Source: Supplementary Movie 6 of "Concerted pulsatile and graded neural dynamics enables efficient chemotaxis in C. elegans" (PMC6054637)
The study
The authors deliver smoothly changing concentrations of the attractive odorant diacetyl to young adult worms held in a microfluidic chip, nose in the flow, and image calcium in identified neurons to learn how they code the gradient.

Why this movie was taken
To record the paired diacetyl-sensing neurons AWA (left, AWAL; right, AWAR) together with AIY, an interneuron that receives input from them. The worm should be the strain expressing GCaMP3 in AWA and AIY in a lite-1 background (green, brighter when calcium rises). Left: cropped green images, top to bottom AIY, AWAL, AWAR. The AIY signal comes from the neurite and is the sum of both AIY cells. Right: matching plots of ΔF/F (blue, left axis) and diacetyl concentration (red, right axis, µM) against time (about 0-15 min). The full traces are drawn throughout; a vertical black line appears to mark the current time. Confocal, 40x, about 1.4 volumes per second according to the methods. No scale bar.

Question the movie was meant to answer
How does the signal in each of AWAL, AWAR and AIY change over time during the gradient, and how do the three relate to one another?

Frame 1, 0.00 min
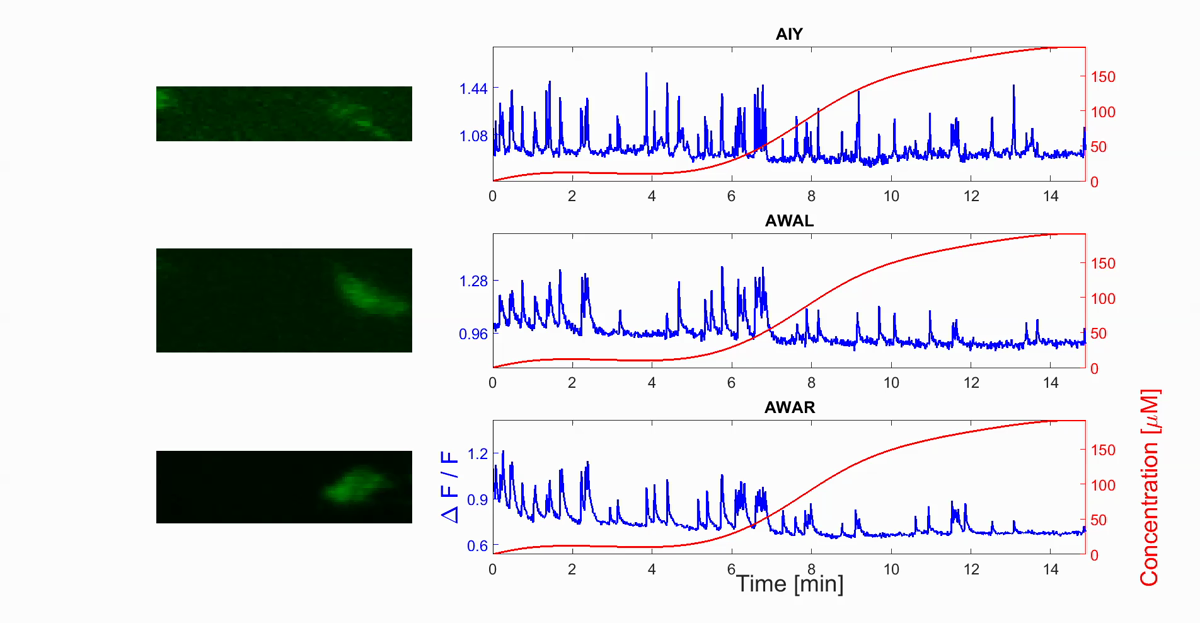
Diacetyl attracts C. elegans mainly through the two AWA neurons, whose cilia at the nose carry the receptor ODR-10. In other work, receptor activation opens TRPV channels, the cell depolarises, and voltage-gated channels admit calcium; AWA can fire calcium action potentials (cited in PMC6894930). AWA passes its signal to interneurons including AIY, which also receives other sensory input and promotes forward runs. GCaMP3 reports calcium in each AWA cell separately, whereas the AIY neurite signal pools left and right cells, so it cannot show which one responded. The experiment asks whether these neurons track odour concentration, its rate of change, or something else as diacetyl rises smoothly.

At the start, diacetyl is near zero and just beginning to climb, but the circuit is not quiet. AWAR calcium is already high, with its cell body brighter than it is between most pulses, and its trace begins well above its resting level. The AIY neurite is also bright, while AWAL sits at its baseline. AWAR therefore enters the recording active without its partner, either because the first trace of odour has triggered it, because it fires spontaneously, or because the start of imaging excites it. With no odour-free period before the gradient, a true resting level cannot be set. The plotted values lie near 1, so they look like fluorescence normalised to a reference level and cannot compare absolute calcium between cells.

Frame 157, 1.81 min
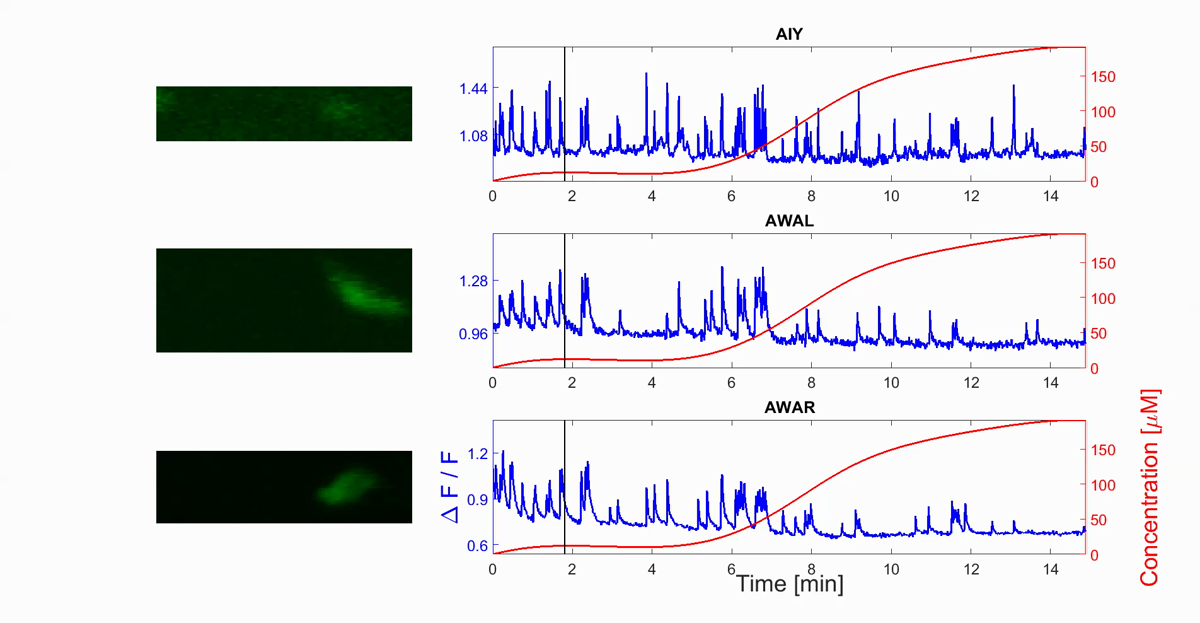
During this first gentle rise in diacetyl, to roughly 10-12 µM, the AWA cells respond with repeated calcium pulses, about one every 15-20 s. AWAR opens alone: it is active in the first 5-8 s, with a brief AIY transient, while AWAL stays flat. AWAL joins at about 0.17 min, and six clear shared events follow, the current time falling on the decay of the one near 1.7 min. Even as the rise flattens, AWAL's pulses do not shrink, so their size follows neither concentration nor slope in a simple way.

Each pulse climbs steeply and decays over several seconds. This suggests regenerative calcium entry, probably through voltage-gated channels, followed by slower clearance and GCaMP3 unbinding. After the start, AWAL and AWAR pulse together, through shared odour input or coupling between them; this recording cannot separate the two. AWAR's solo start already shows that one cell can fire without the other.

AIY pulses at nearly the same times but returns to baseline faster, consistent with transient excitation by AWA, though timing alone does not prove it. AWAR's baseline is already falling, while AWAL's changes little.

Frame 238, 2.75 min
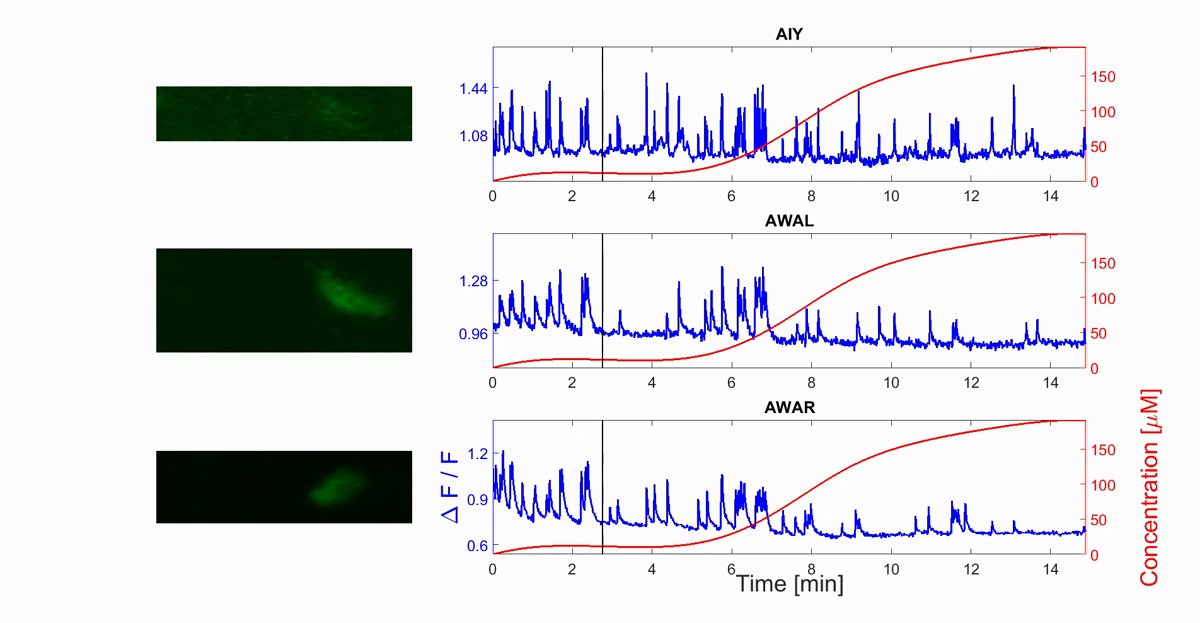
Diacetyl has peaked near 12 µM, at about 2.0 min, and is just starting to decline, and pulsing gives way to silence. After a pause of about 30 s, AWAL and AWAR fire a tight cluster of calcium pulses together at about 2.2-2.4 min. Both cell bodies brighten, then fade over 10-20 s to their lowest levels so far. The later pulses begin before the first has fully decayed, so calcium stays raised through the cluster. AIY pulses at the same times but recovers sooner, again consistent with AWA drive.

The cluster is as large as the earlier pulses although the odour is no longer rising, so neither instantaneous slope nor relative rise dictates each pulse. Its late timing could reflect recent odour history, or chance firing in an excitable cell. The silence that follows, at a concentration almost unchanged from when pulses were frequent, suggests that odour level alone does not maintain firing. Adaptation could quiet the cells, and so could the odour's slow fall, by now some 10-15% per minute; one short gap cannot separate them.

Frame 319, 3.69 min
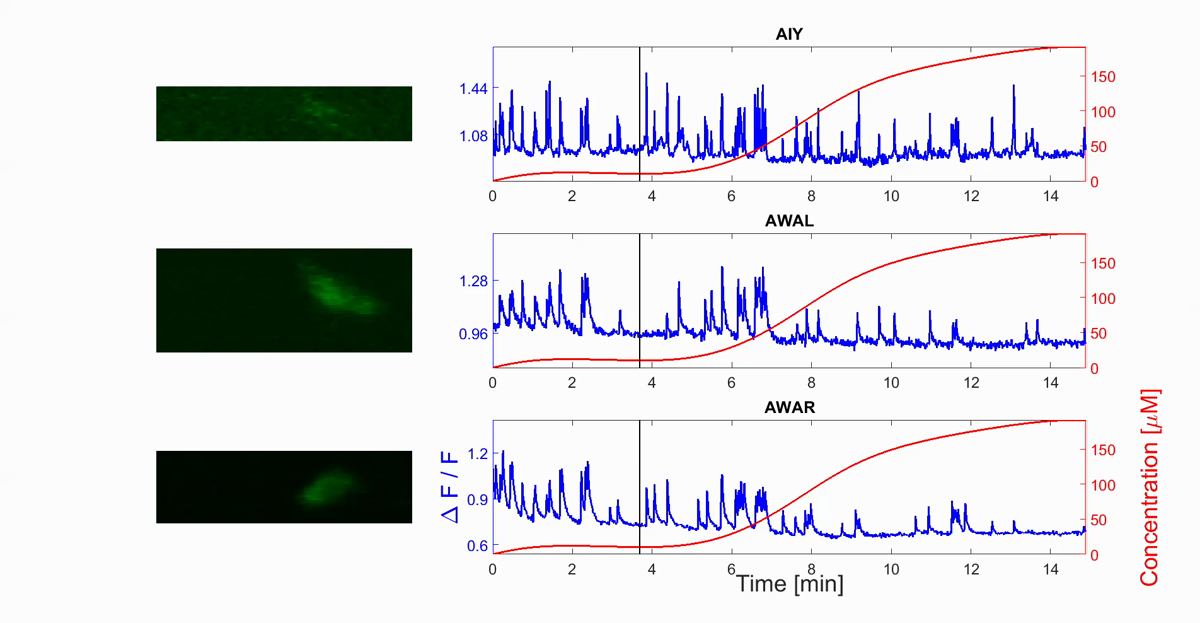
The AWA pair is now barely active: as diacetyl drifts down by about a micromolar, firing falls to a few weak calcium pulses. AWAR pulses alone at about 2.95 min, with no clear AWAL partner, and the two cells then pulse within seconds of each other near 3.15 min. AWAR's solo pulse is about a third of the average earlier height, and the later pulses are a little over half of it. Both cells then stay near baseline for about 30 s, so the silence noted earlier was a pause within sparse firing.

The pair is loosely coupled at best. In the second event AWAR leads and AWAL follows some 3-4 s later, which shared odour with unequal thresholds, or weak coupling, could each produce. AIY gives a small transient with AWAR's solo pulse and a larger one in the second event, but that one peaks with AWAR, before AWAL brightens. AIY's larger response therefore need not come from two active AWA cells; AWAR alone may excite it with varying strength, and AIY has other inputs.

Falling odour and adaptation could each explain the reduced firing; here they occur together and cannot be separated.

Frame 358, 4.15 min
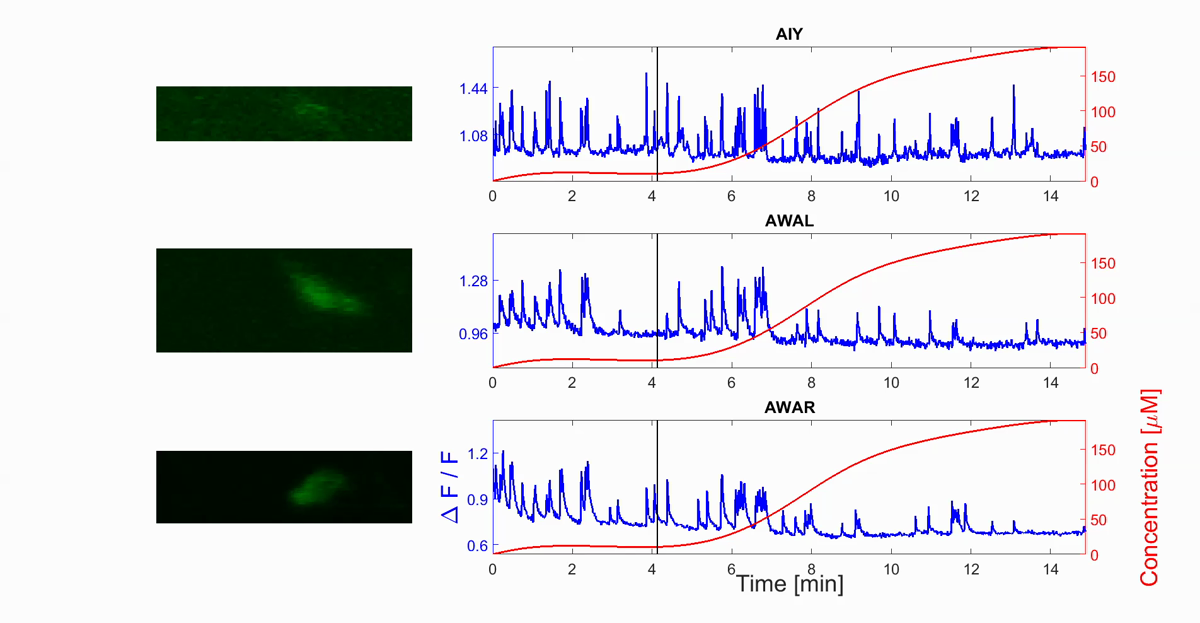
AWAR becomes active again on its own while AWAL stays silent, splitting the pair. As diacetyl passes through its shallow minimum near 10 µM and is only just turning upward, AWAR fires two calcium pulses, at about 3.9 and 4.1 min; its cell body brightens with each and is now fading from the second. AWAL's trace and cell body stay near baseline. The two cells should be sampling nearly the same odour, so AWAR probably has a lower effective threshold or has recovered sooner from adaptation. Chance firing near threshold could also explain it.

AIY responds to both AWAR pulses and recovers quickly each time. Its first transient is the tallest in its whole trace, although AWAL contributes no visible pulse. This strengthens the case that AWAR alone can be enough to excite AIY. The second AIY transient is less than half as tall, although AWAR's two pulses reach nearly the same level about 12 s apart. AIY's gain can therefore change within seconds, through its own recovery, synaptic depression or other inputs.

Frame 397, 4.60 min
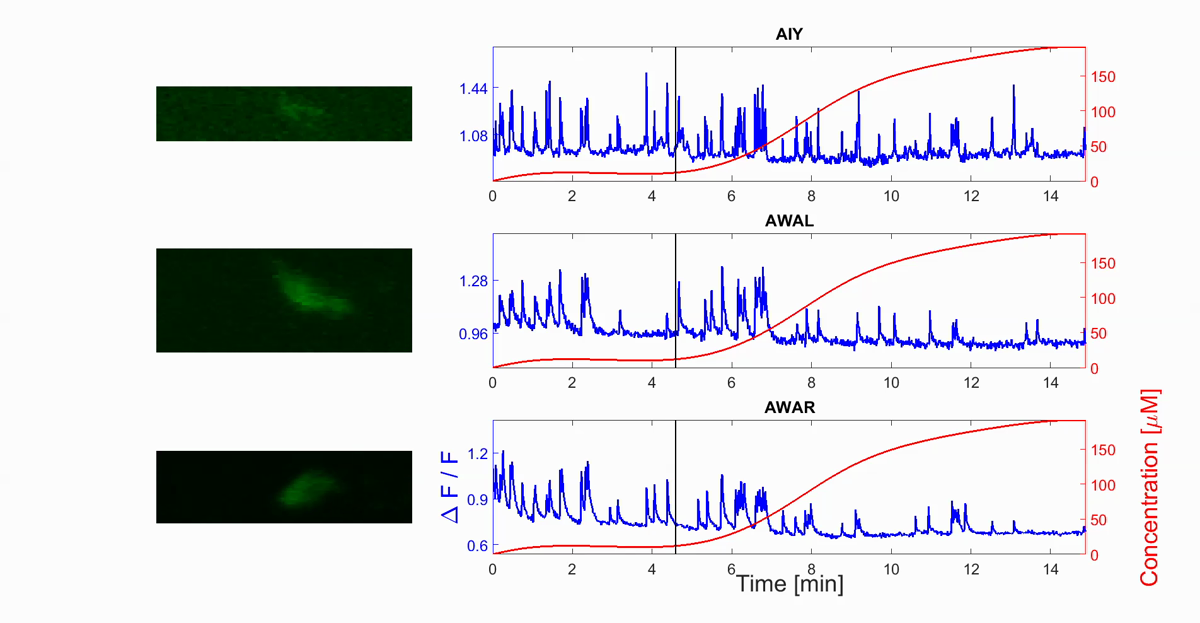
AWAL rejoins AWAR as diacetyl begins its second rise, still only about 12 µM. Both cells fire at about 4.4 min. AWAR's calcium pulse is slightly larger than its two recent solo pulses, whereas AWAL's is small, about a third of its biggest earlier ones. AWAR therefore resumed firing about half a minute before its partner, which fits a difference in threshold or recovery from adaptation, though chance firing remains possible. AWAL's return could be driven by the renewed rise, by recovery, or by both.

AIY gives a tall transient with this shared pulse, slightly smaller than its response to AWAR alone near 3.9 min, so its size still does not follow the number of active AWA cells.

AIY also moves on its own. From about 4.15 to 4.3 min its calcium swells gently while AWAL is flat and AWAR only finishes decaying. After the shared transient it falls to baseline, and it is now creeping up again with both AWA cells near rest. These slow rises without AWA pulses suggest drive from other sensory neurons or from AIY's own dynamics, although AWAR's lingering calcium could contribute to the first.

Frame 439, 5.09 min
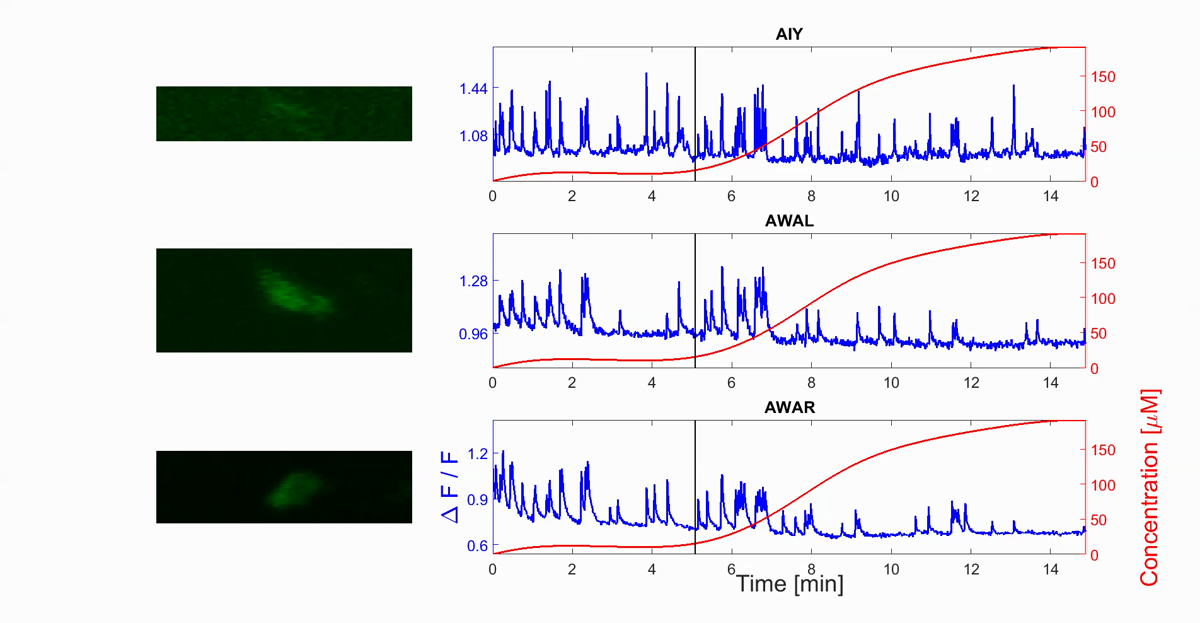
AWAL now fires alone, reversing the earlier asymmetry. As diacetyl climbs from about 12 to 16 µM, AWAL produces one calcium pulse near 4.7 min, roughly as tall as many of its early pulses. Its cell body brightens, then fades over 10-20 s, while AWAR's trace stays flat. AWAL's weak pulse at 4.4 min was therefore not a lasting loss of capacity. With each AWA cell having now fired without the other, a fixed difference in sensitivity cannot explain the mismatch. More likely, each cell's recent firing and recovery, plus chance near threshold, decide which one fires; AWAR had just fired three times and might have been refractory.

AIY responds to AWAL's pulse too, so either AWA cell is probably enough to excite it. Unusually, its recovery is not clean: small bumps follow the main transient before the signal drops slightly below its usual baseline by about 5 min. AWAL's lingering calcium or AIY's other inputs could sustain this tail.

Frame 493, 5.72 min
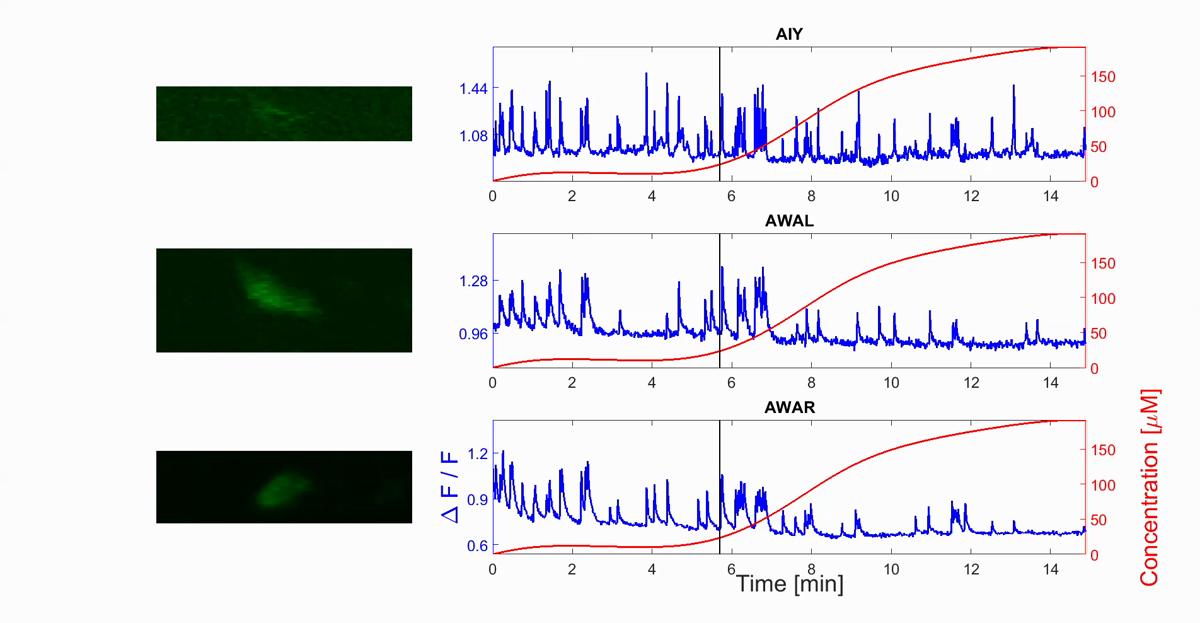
The AWA pair has returned to frequent firing as diacetyl climbs more steeply, from about 16 to 23 µM, although the two cells still take turns as well as fire together. AWAR pulses alone near 5.15 min, both cells pulse near 5.35 min, and AWAL then fires again near 5.5 min without a clear AWAR counterpart. Each AWA cell body brightens around its own pulses and has largely faded by now.

AIY responds to all three events, so the interneuron receives a denser train than either AWA cell produces by itself. Two partly independent sensors may thus cover each other's gaps. The first AIY transient is small, unlike its large responses to AWAR near 4 min, so AIY's own state or other inputs probably set the gain.

The odour is rising about as fast as it did early on, from a higher background. Renewed firing fits sensitivity to increases more than to absolute level, but recovery from adaptation could contribute.

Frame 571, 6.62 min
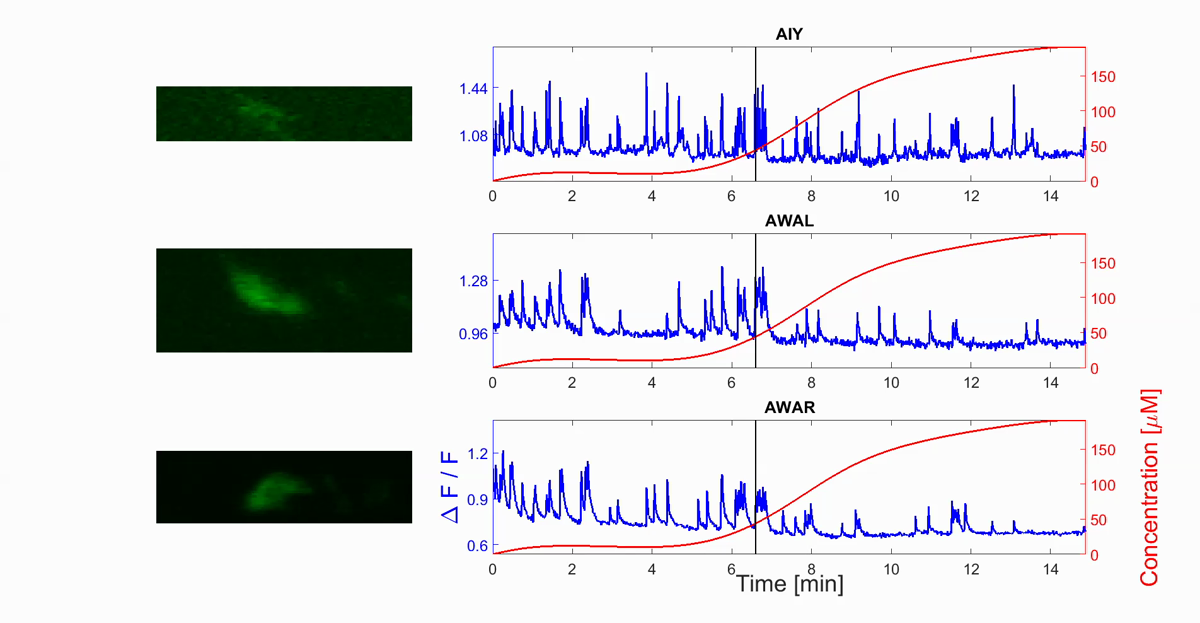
The AWA pair shifts from taking turns to firing largely together, and from single pulses to bursts, as diacetyl steepens from about 23 to 43 µM. Both cells give one large shared pulse near 5.75 min, among AWAL's tallest, then fall quiet for roughly 15-20 s. A tight cluster follows at about 6.1-6.35 min, with AWAR apparently starting just before AWAL. New pulses arrive before calcium has cleared, so both cell bodies stay bright before partly fading. Both are now brightening again at the onset of a second cluster.

The stronger rise probably pushes both cells past threshold more often, overriding the small differences that separated them. Pulse height hardly grows, so the stronger stimulus appears mainly as more frequent pulses, each probably limited by the cell's own excitability and the sensor. The gaps suggest brief refractoriness or adaptation, not sustained depolarisation.

AIY follows each burst with separable peaks and recovers faster, and its neurite is brightening now.

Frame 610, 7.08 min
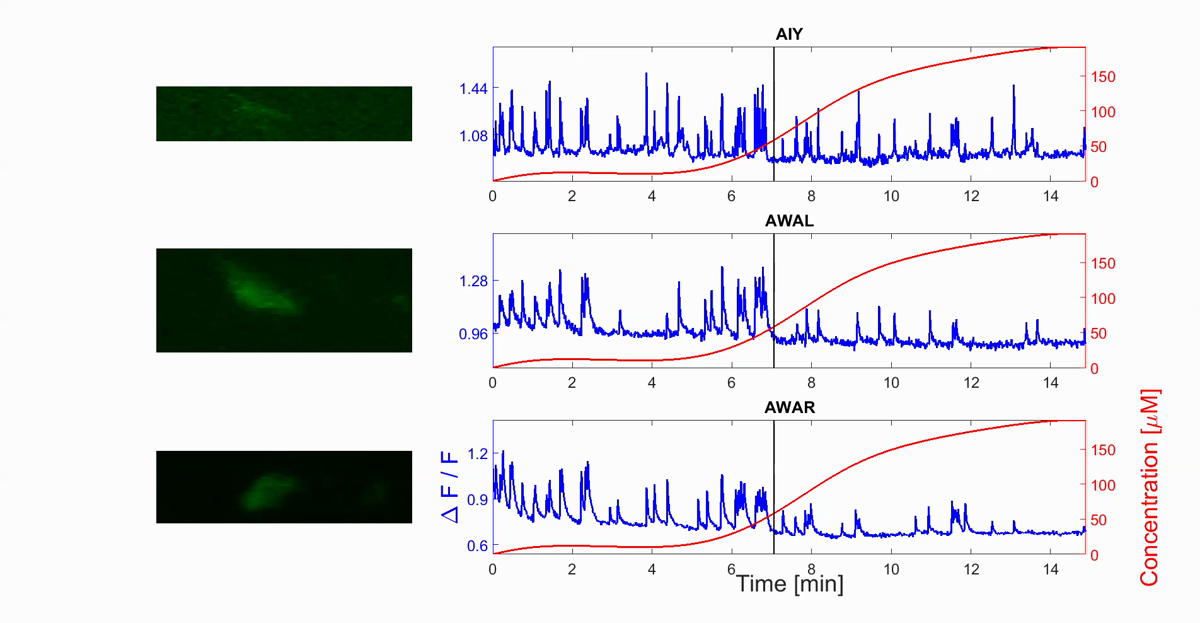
The AWA pair completes its second dense burst and then goes quiet even though diacetyl is still climbing steeply, from about 43 to 60 µM. AWAL and AWAR fire several closely spaced calcium pulses together between about 6.6 and 6.85 min, and their cell bodies stay bright, then fade over the next 10-15 s. AIY resolves the burst better: its neurite brightens, dims and brightens again while AWAL stays raised, then falls to baseline by about 6.9 min, ahead of both AWA cells.

The odour is rising at least as fast as when the burst began, so a steep rise does not guarantee continuous firing. Refractoriness or adaptation after the burst, perhaps from accumulated calcium, is the likely brake; one gap cannot distinguish them.

AWAL settles slightly below its earlier baseline and AWAR continues its decline, which could mean lower resting calcium, or a small focus shift or bleaching. AIY is different: it drops to about the level it touched near 5 min and then recovered from, so its low baseline is a reversible state, perhaps reduced tonic input, and not simply bleaching.

